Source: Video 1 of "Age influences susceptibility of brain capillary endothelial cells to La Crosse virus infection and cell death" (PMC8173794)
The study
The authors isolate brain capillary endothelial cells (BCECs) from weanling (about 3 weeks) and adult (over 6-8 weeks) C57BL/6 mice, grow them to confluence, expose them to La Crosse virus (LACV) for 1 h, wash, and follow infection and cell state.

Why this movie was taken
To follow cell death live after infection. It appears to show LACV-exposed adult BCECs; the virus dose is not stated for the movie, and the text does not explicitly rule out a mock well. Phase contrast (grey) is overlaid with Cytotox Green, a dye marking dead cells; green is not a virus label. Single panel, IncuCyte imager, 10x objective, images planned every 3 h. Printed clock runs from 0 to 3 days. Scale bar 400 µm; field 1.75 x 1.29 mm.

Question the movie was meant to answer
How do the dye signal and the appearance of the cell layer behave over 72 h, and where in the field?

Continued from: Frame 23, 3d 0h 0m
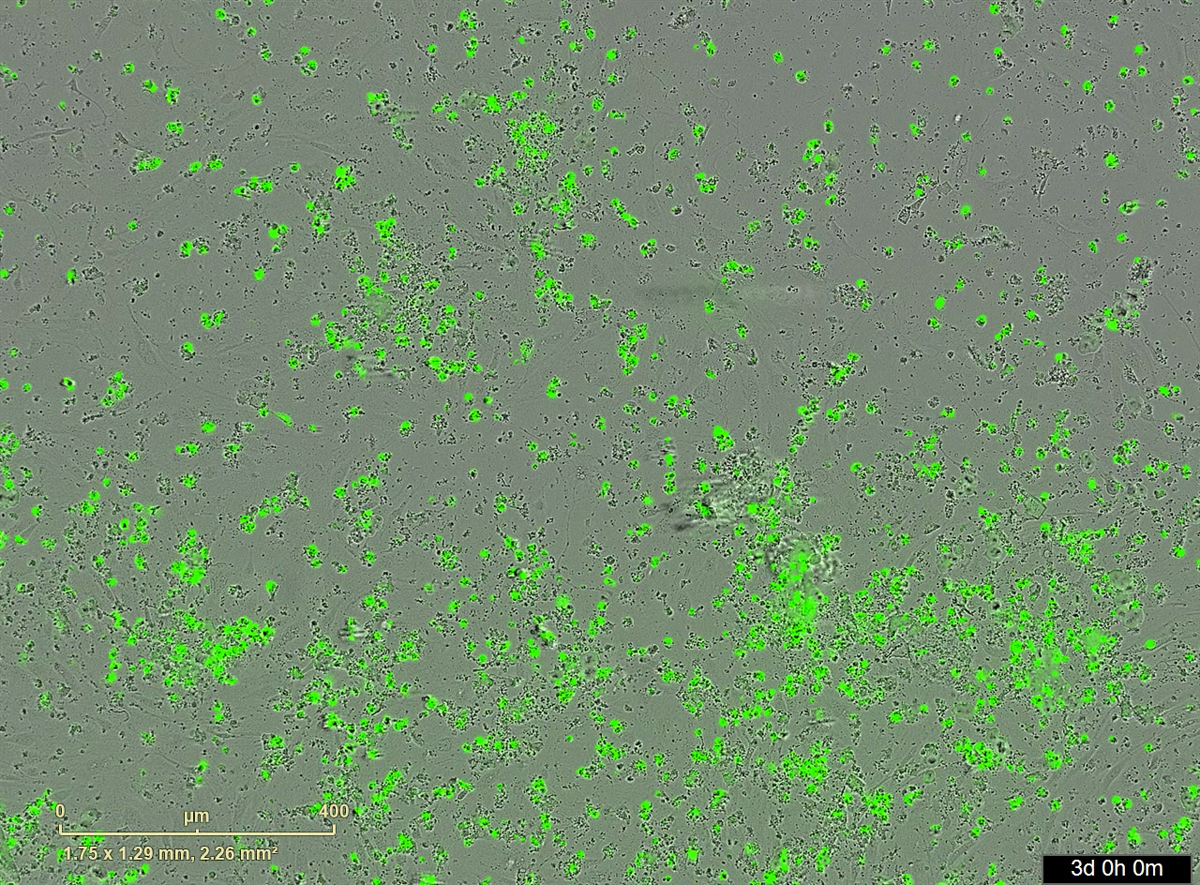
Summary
Brain capillary endothelial cells survive as a thin, crawling sheet while their intact membranes exclude Cytotox; ruptured cells admit it. At 0 h, flat spindle cells already lie among many dye-positive bodies, probably remains from isolation. During the first hours scattered remains gather into foci, probably swept by crawling cells. Single cells then die throughout the watch. A flat, dye-free cell draws in its processes, rounds or fragments, and usually takes in Cytotox 3 to 9 h later, where it lies. The first cell followed this way contracts and begins to stain at 9 h; more do so through the second and third days, with a burst in the upper half around 54 h. From 27 h, loose aggregates also arrive and leave without exposing holes, and the lower-centre focus thickens and flattens repeatedly. Dye-positive bodies number about 550 at 9 h and 820 at 72 h. Flat, unstained cells persist between foci, and no sudden wave of death or widening gap appears.

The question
The movie answers this well for where and when, but not why. Cytotox is present from the start and rises gradually, by roughly half in body count from 9 to 72 h. It stays densest in the lower half, but the upper half gains proportionally more, about 165 to 270 bodies, as isolated cells die there. In sparse regions new deaths can be told from drifting remains because the dying cell is seen first; inside the foci they cannot, so total death is not known. The layer looks largely continuous, though thin cells and debris limit that judgement. The companion weanling movie, counted the same way, rises about fourfold, from about 390 to 1,730 bodies. This agrees with its supplement caption that death is more widespread there, but one field each, with different starting density and display, is not a test of age. No virus signal or mock well is shown, so infection, resistance and a virus effect remain unproven.

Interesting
Cells shrink hours before their membranes admit dye. This order suggests apoptosis followed by secondary rupture, so Cytotox lags the decision to die. I am confident of the order in the cells followed, and less so of the mechanism; a live caspase-3/7 reporter with a virus stain would test it and show whether the dying cells are infected or bystanders.

Several foci keep nearly the same places from 0 to 72 h while loose material comes and goes. Sticky matrix or capillary fragments may anchor them. I am sure of the persistence, but not the cause; staining for collagen IV and laminin, with gentle washing, would test it. A few remains also dim while their outlines stay, perhaps as DNA degrades, but most keep their dye between scans.

The spindle streams grow fainter, also between 24 and 72 h when image contrast is similar; the sharper 0 h scan exaggerates the change. Some cells are lost, and survivors may spread thinner or lose alignment. I am fairly sure of the lower visibility and unsure how much is cell loss. Live membrane and nuclear labels, VE-cadherin or claudin-5 staining and barrier resistance, in matched mock and infected wells, would separate these.

